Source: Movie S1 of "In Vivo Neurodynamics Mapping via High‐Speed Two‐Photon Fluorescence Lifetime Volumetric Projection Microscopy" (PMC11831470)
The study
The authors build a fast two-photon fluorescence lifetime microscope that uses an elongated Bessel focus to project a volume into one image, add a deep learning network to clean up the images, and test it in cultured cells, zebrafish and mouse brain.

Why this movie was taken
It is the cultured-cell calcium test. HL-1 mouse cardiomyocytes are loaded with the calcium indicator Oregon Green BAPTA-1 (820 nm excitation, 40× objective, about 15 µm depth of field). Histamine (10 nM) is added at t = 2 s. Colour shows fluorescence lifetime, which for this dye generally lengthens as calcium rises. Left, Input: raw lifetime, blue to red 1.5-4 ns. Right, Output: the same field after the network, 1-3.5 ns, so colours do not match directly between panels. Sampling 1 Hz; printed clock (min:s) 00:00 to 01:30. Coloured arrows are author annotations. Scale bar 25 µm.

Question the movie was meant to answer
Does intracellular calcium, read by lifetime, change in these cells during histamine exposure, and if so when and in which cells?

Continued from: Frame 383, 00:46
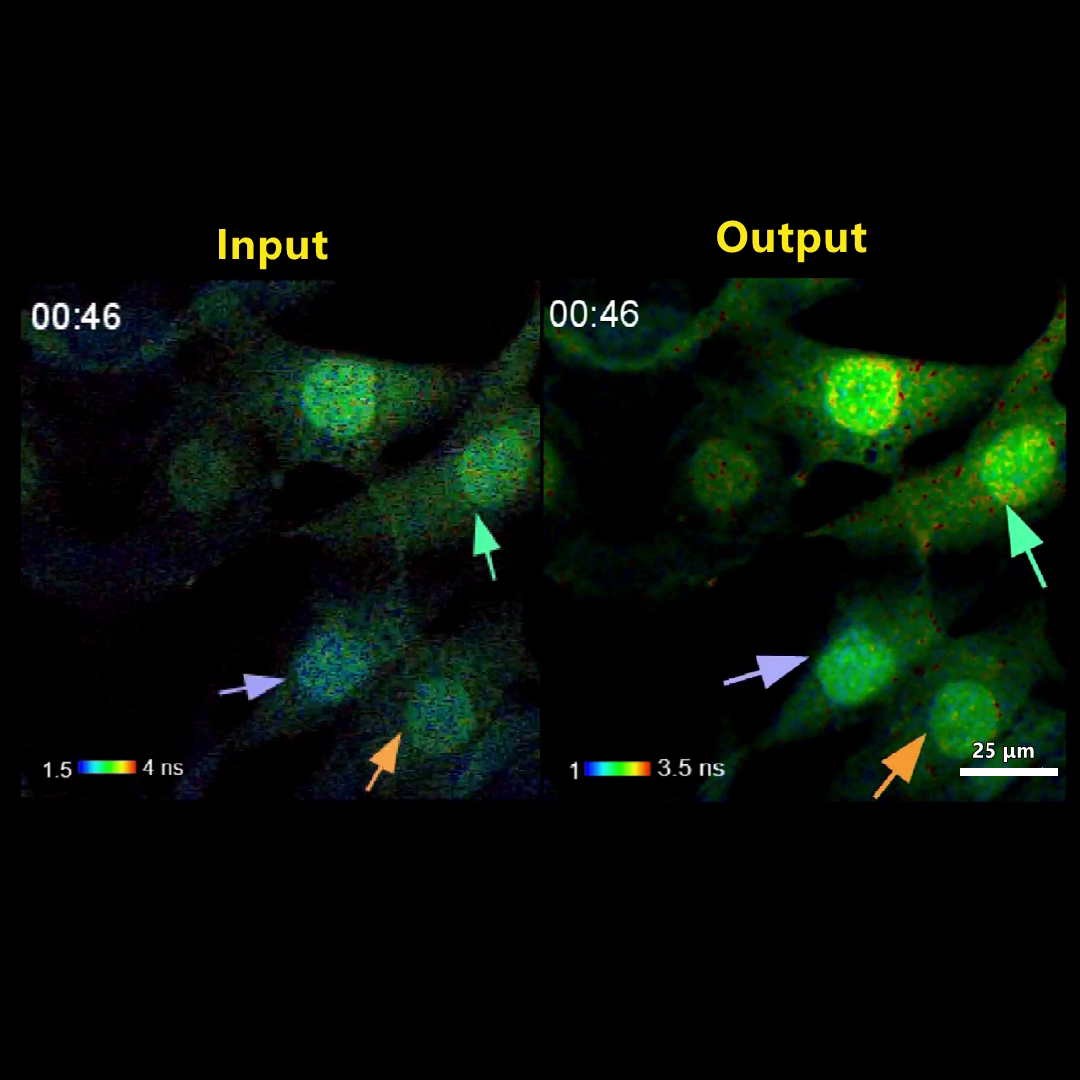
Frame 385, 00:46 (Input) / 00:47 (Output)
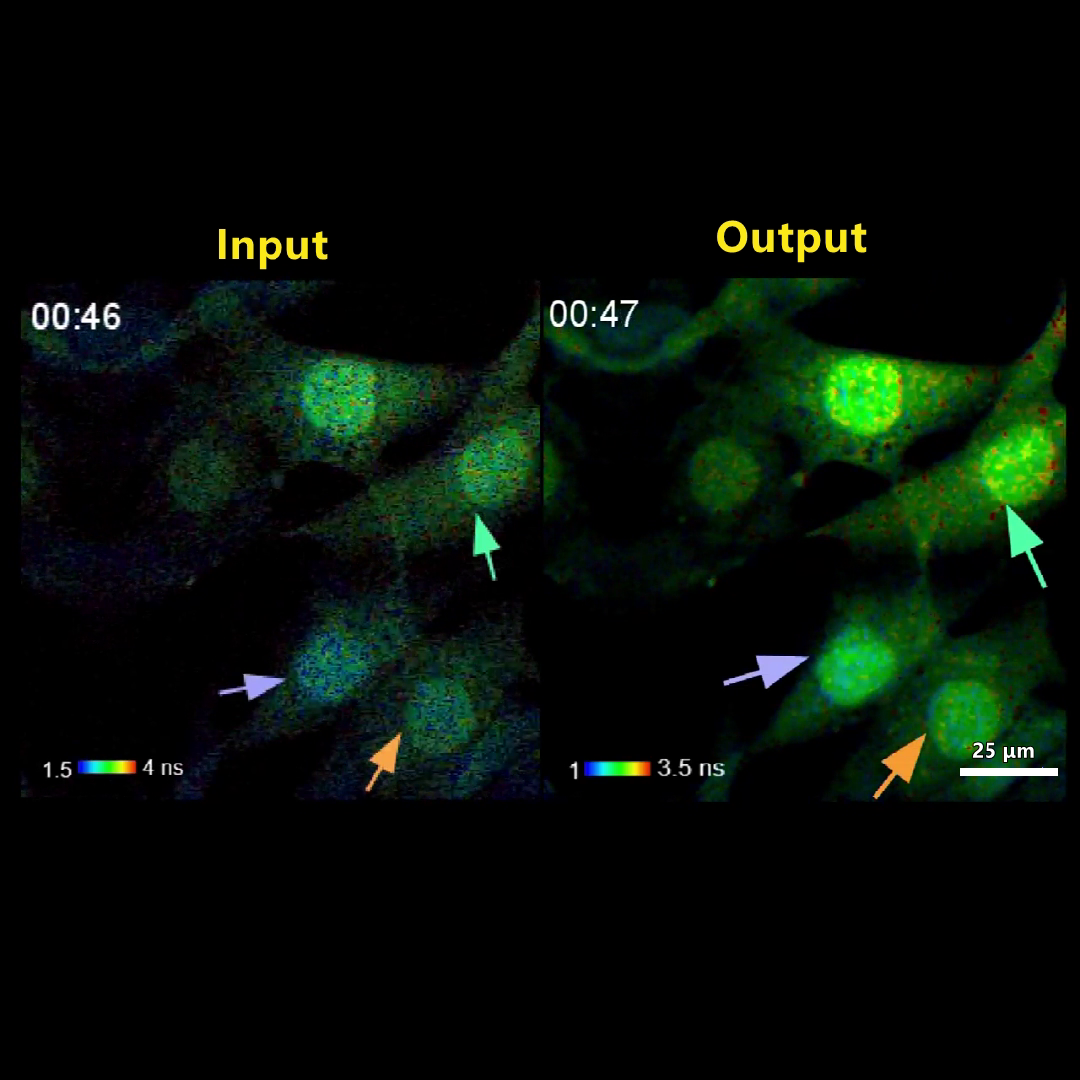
The cells hold their calcium over this second, apart from the faint left-hand cell, which continues to recover. Only the network output has advanced. In it, the left-hand nuclear lifetime drops from about 2.5 to 2.4 ns, a step in the direction it has been moving since about 31 s, and the left-margin patch shortens too. Removal by SERCA and sodium–calcium exchange therefore probably still exceeds release or entry in both, though the size of a single step in such dim regions is uncertain.

The upper cell and the right-hand neighbour change by no more than their flicker, consistent with release or entry still balancing removal. Both members of the lower pair are unchanged, at about 2.2 ns in the output. Their climb is so slow that one second would not be expected to show it. Nothing moves along the bridging process.

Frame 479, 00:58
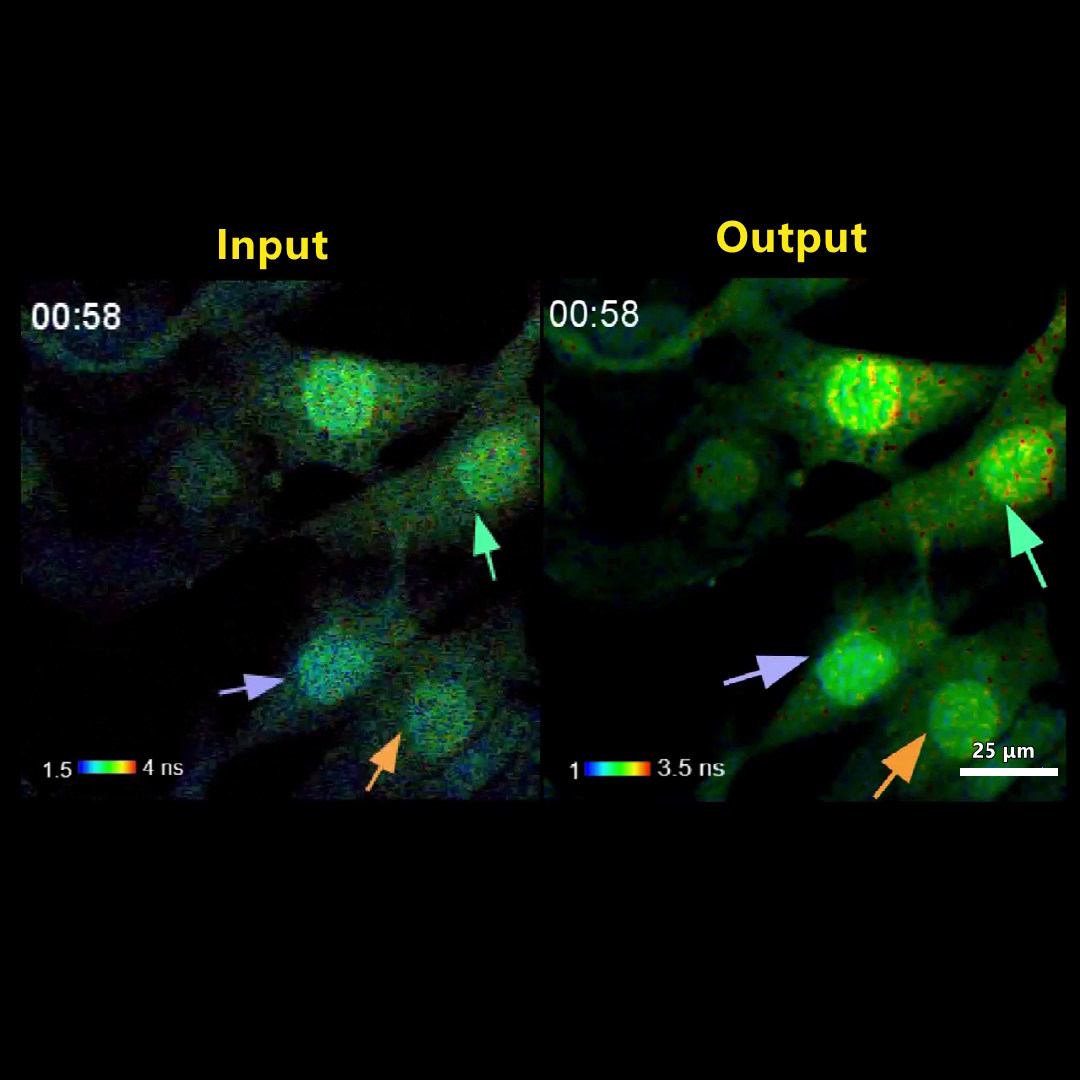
Calcium falls further in the faint left-hand cell while the lower pair keeps rising slowly. The left-hand nuclear lifetime shortens from about 2.6 to 2.4 ns in raw and processed data, and it is dimmer than at its peak, as expected when calcium leaves the dye. The left-margin patch shortens in parallel. SERCA and sodium–calcium exchange remain the likely removers; bleaching might add to the dimming but would not readily shorten lifetime.

In the lower pair, the right member makes a small but steady gain in both panels, from about 2.43 to 2.5 ns. The left member, near 2.3 ns at the start of this interval, reaches about 2.35, continuing a climb under way for tens of seconds rather than joining afresh. A leak-like imbalance, with slow release or entry slightly exceeding removal, would fit such a smooth rise.

The upper cell stays flat near 2.66 ns. The right-hand neighbour holds and perhaps edges up to 2.7, so sustained release or entry probably still matches or slightly exceeds removal there. The drop in lifetime across the narrow part of the bridging process remains, without an advancing front.

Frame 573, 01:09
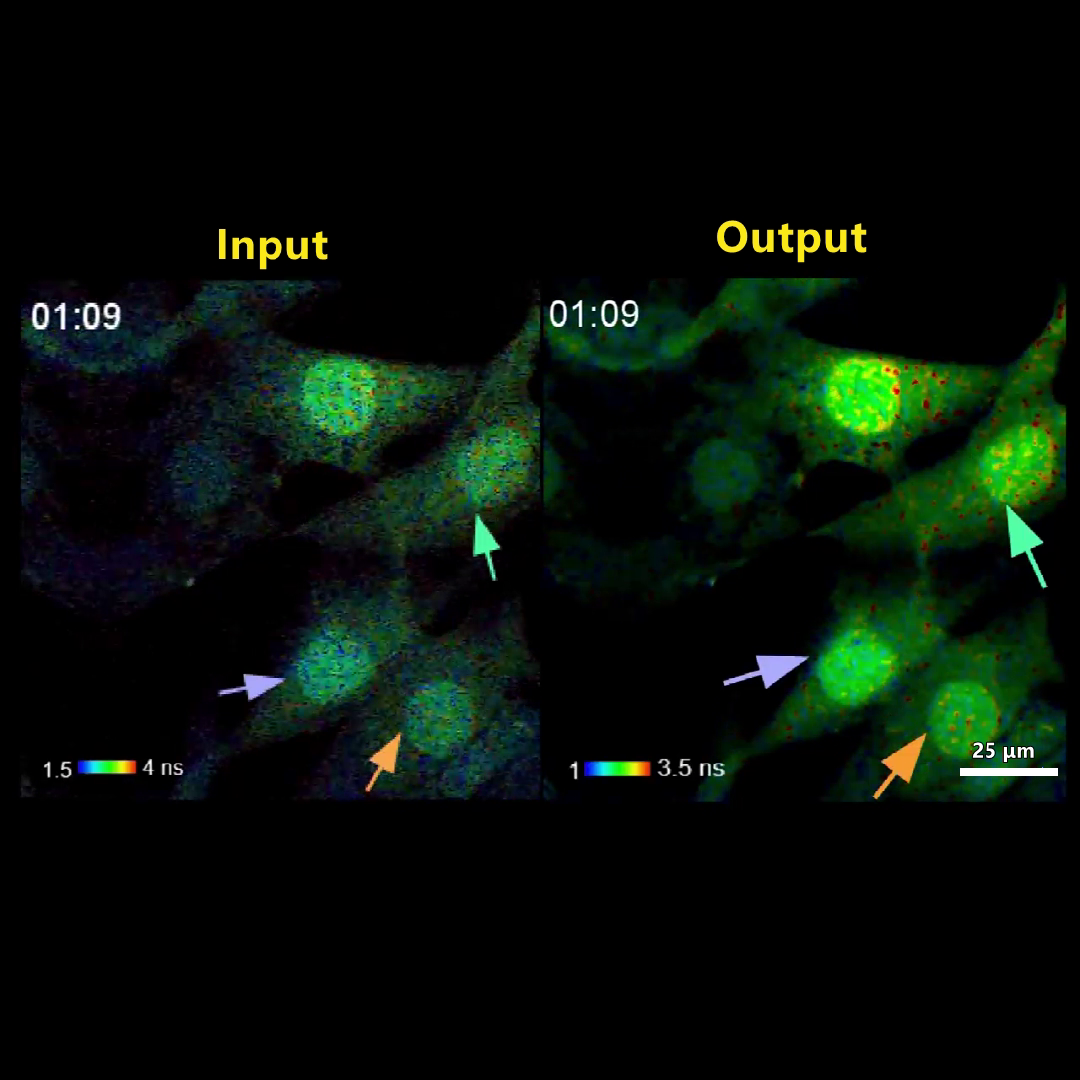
The faint left-hand cell completes most of its calcium recovery while the lower pair's left member still gains. The left-hand nuclear lifetime falls from about 2.4 ns to about 2.1 by 66 to 68 s in both panels, then levels off. That is the level it had just before its abrupt rise, above its first value of about 1.8, so the burst has been cleared but not the earlier slow gain. The left-margin patch comes down with it. Lifetime barely depends on dye amount, so bleaching alone would not readily explain the shortening; clearance by SERCA and sodium–calcium exchange remains likely.

The pair's left member lengthens smoothly from about 2.33 to 2.4 ns, in raw and processed data alike. The right member stays near 2.5 ns, with little further gain. Weak release or entry only slightly outpacing removal could produce such slow changes.

The upper cell remains flat near 2.66 ns and the right-hand neighbour near 2.7, so both balance release or entry against removal. The bridging process carries no advancing rise.

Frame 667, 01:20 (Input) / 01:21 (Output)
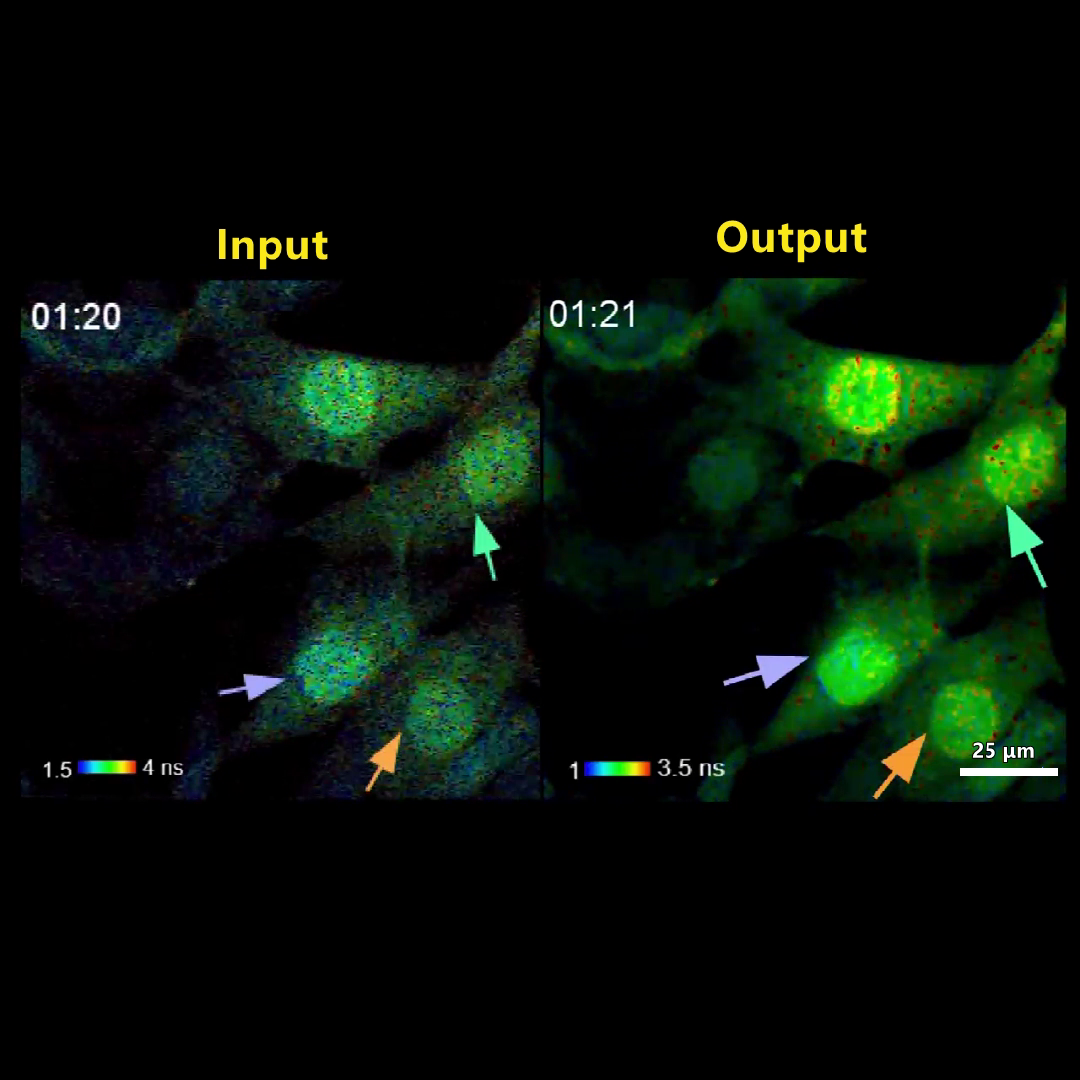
The cells have largely settled, each at its own calcium level. In the lower pair both members hold their gains and creep up by a few hundredths of a nanosecond: the left stays at about 2.4 ns and the right at 2.5 to 2.6, in raw and processed data. They move in the same direction, although the right member started slightly lower and has gained more. Different receptor numbers, IP3 production or clearance could set the two levels.

The faint left-hand nucleus stays near 2.1 ns, with no second burst, so removal and release are again in balance there at the level that preceded its sudden rise. The patch at the left margin is likewise flat.

The upper cell keeps its partly recovered level near 2.66 ns, and the right-hand neighbour reaches about 2.75, the longest of the cells now. Its calcium has crept upward throughout, which suits slow sustained entry better than one brief store release, although slow, continuing IP3 signalling could do the same. The output does not disagree with the raw data in direction for any of these cells.

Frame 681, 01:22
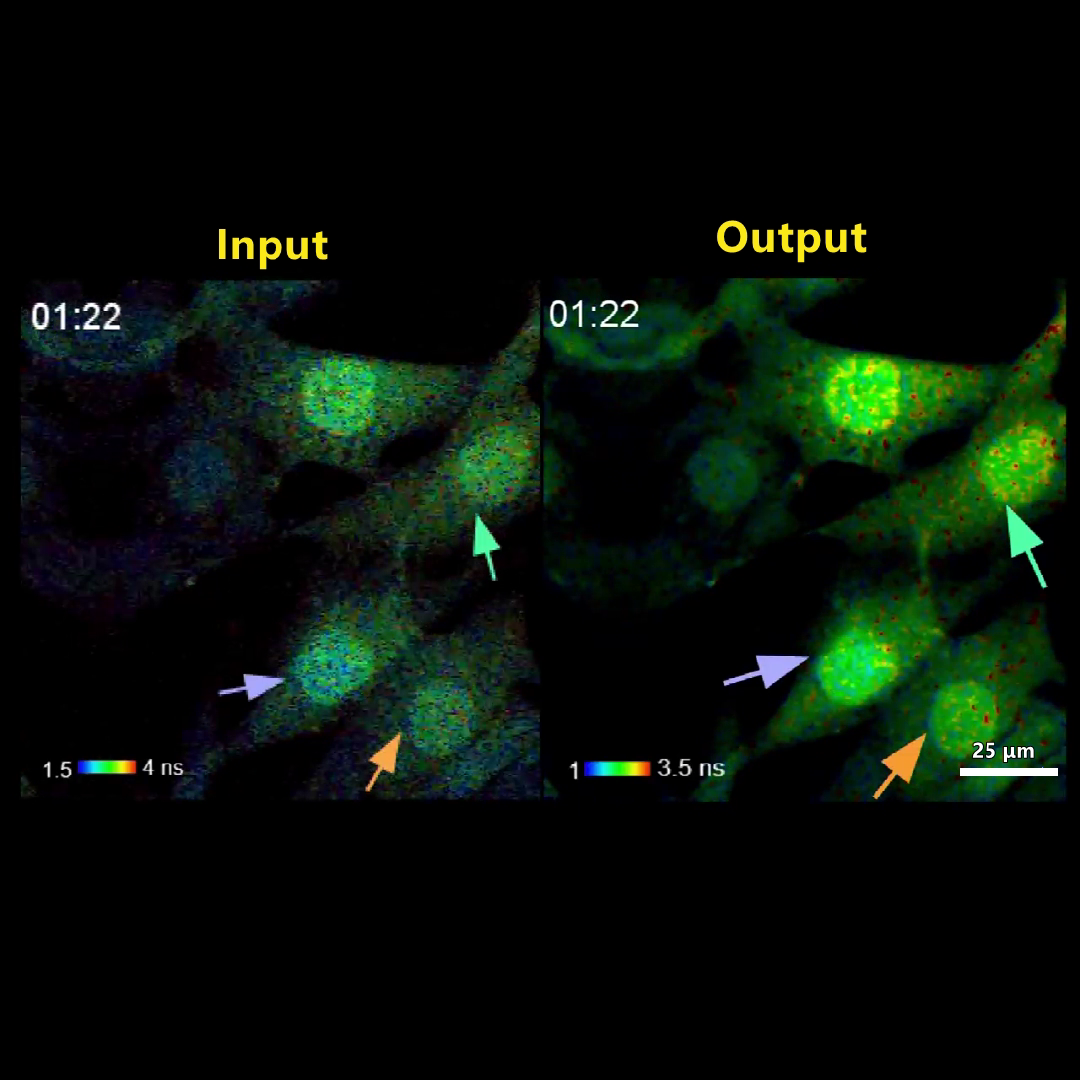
The cells hold their calcium over these one to two seconds, with no recruitment and no recovery beyond flicker. Both members of the lower pair keep the lifetimes they had at 80 s, about 2.4 ns in the left and 2.5 to 2.6 in the right, within the scatter from sample to sample. Short-lifetime patches inside the left member's nucleus are offset by longer ones, so its average gives no reason to infer calcium loss. Weak release or entry and removal by SERCA and sodium–calcium exchange are therefore close to balanced in both.

The right-hand neighbour gains longest-lifetime specks without a matching change in its average, so this is not a further rise. The upper cell flickers around its partly recovered level. The faint left-hand nucleus remains near 2.1 ns with no sign of a second release, and the bridging process carries no advancing rise.

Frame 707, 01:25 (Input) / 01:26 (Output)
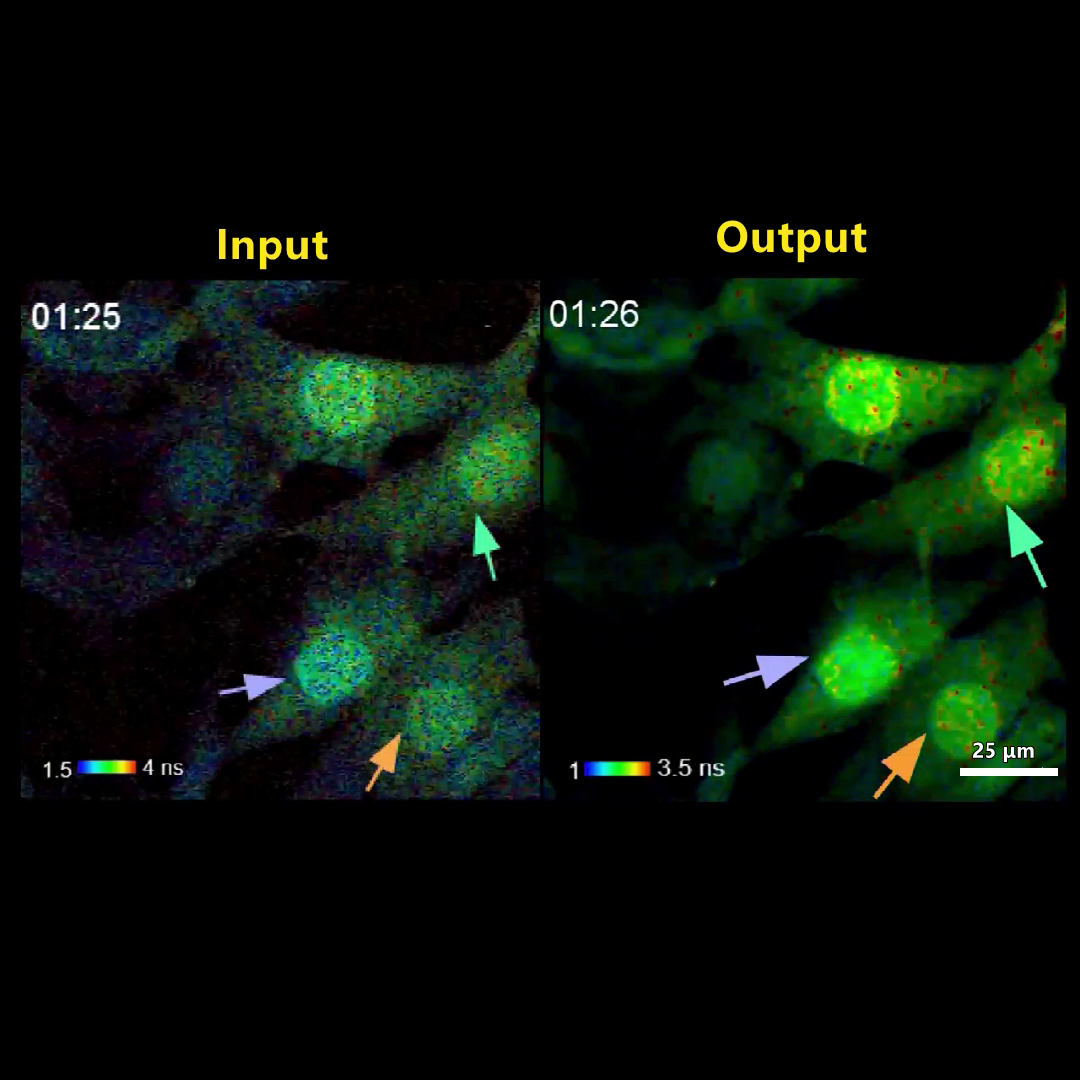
A strip of cell at the top margin shows the first hint of a new calcium rise, while the cells followed so far hold theirs. The strip had stayed near 2.1 ns; in the output it lengthens to about 2.25 ns at 85 s and 2.4 at 86 s, and the raw panel is only just beginning to follow at 85 s. Seconds-scale lengthening confined to one cell looks like local recruitment, but with one or two samples and a cell cut off by the edge it is provisional.

The lower pair keeps its gains, with the left member near 2.45 ns and the right near 2.6, so release or entry is at least matching removal in both. The right-hand neighbour stays near 2.8 ns and the upper cell near 2.7, each within its flicker. The faint left-hand nucleus stays near 2.1 ns. Raw brightening around 84 s extends across the whole field without a shift in lifetime, so it does not indicate calcium release.

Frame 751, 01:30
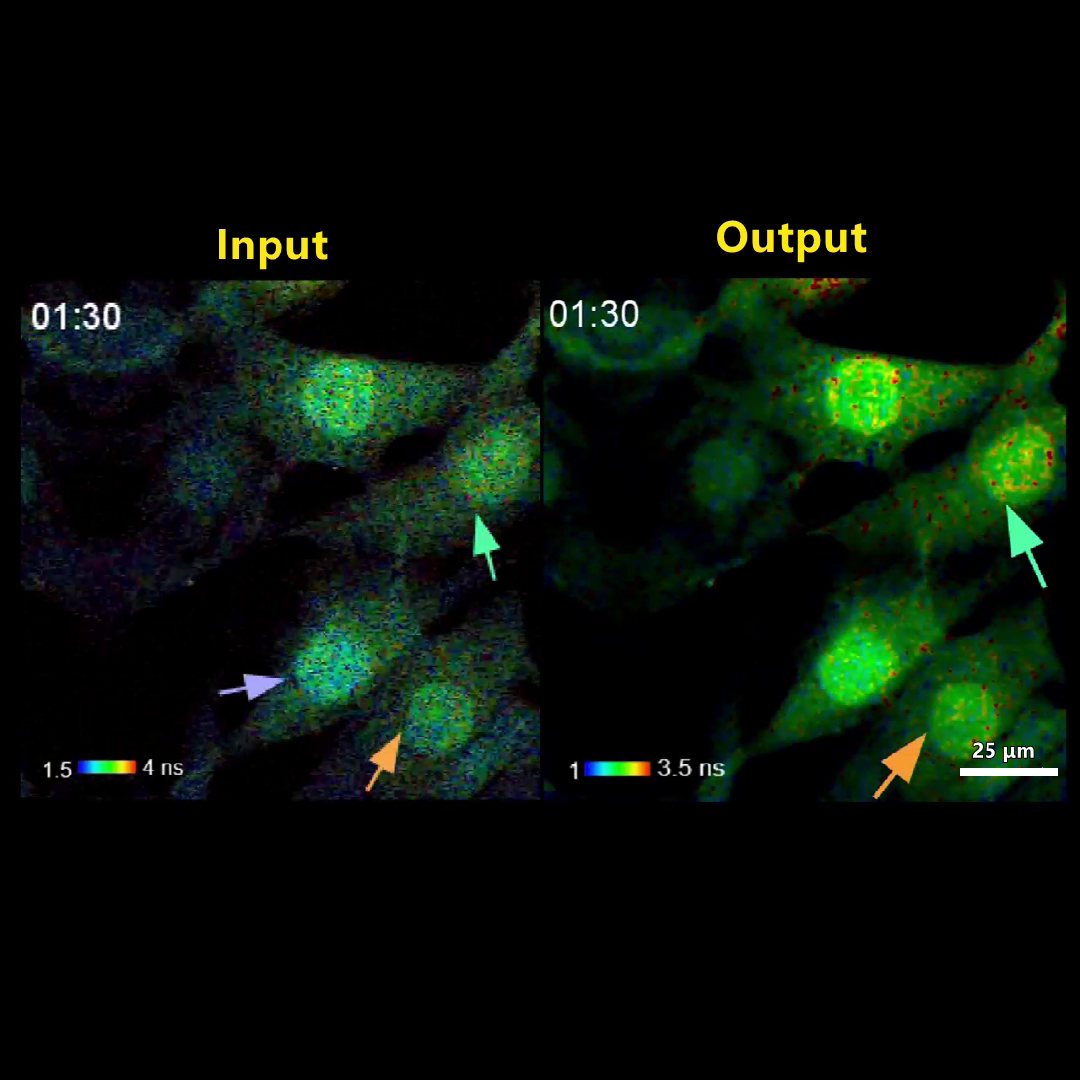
A last cell responds as the recording ends. The strip at the top margin lengthens in lifetime from about 2.1 ns at 85 s to about 3.0 at 89 to 90 s in the raw data, nearly as much in the output, and brightens at the same time. The surrounding cells neither move nor change with it, so a field shift is excluded and a focus change is unlikely; a genuine calcium burst is the best reading. Its speed resembles the earlier burst in the faint left-hand cell, as expected if release becomes self-reinforcing once a threshold is passed.

The other responders end with calcium still raised: the right-hand neighbour near 2.75 ns, the upper cell near 2.66 after its partial recovery, and the lower pair near 2.6 on the right and 2.45 on the left. The faint left-hand cell and its left-margin partner have come back to about 2.1 ns. The cell in the upper left corner has stayed near 2.0 ns throughout, so not every cell responds, and a lifetime drift common to the whole field is unlikely.

Overall, calcium rises within seconds of histamine in one cell and tens of seconds later in others. Uneven IP3 signalling would fit, but without an untreated control or receptor blocker, spontaneous activity and other receptors remain possible.

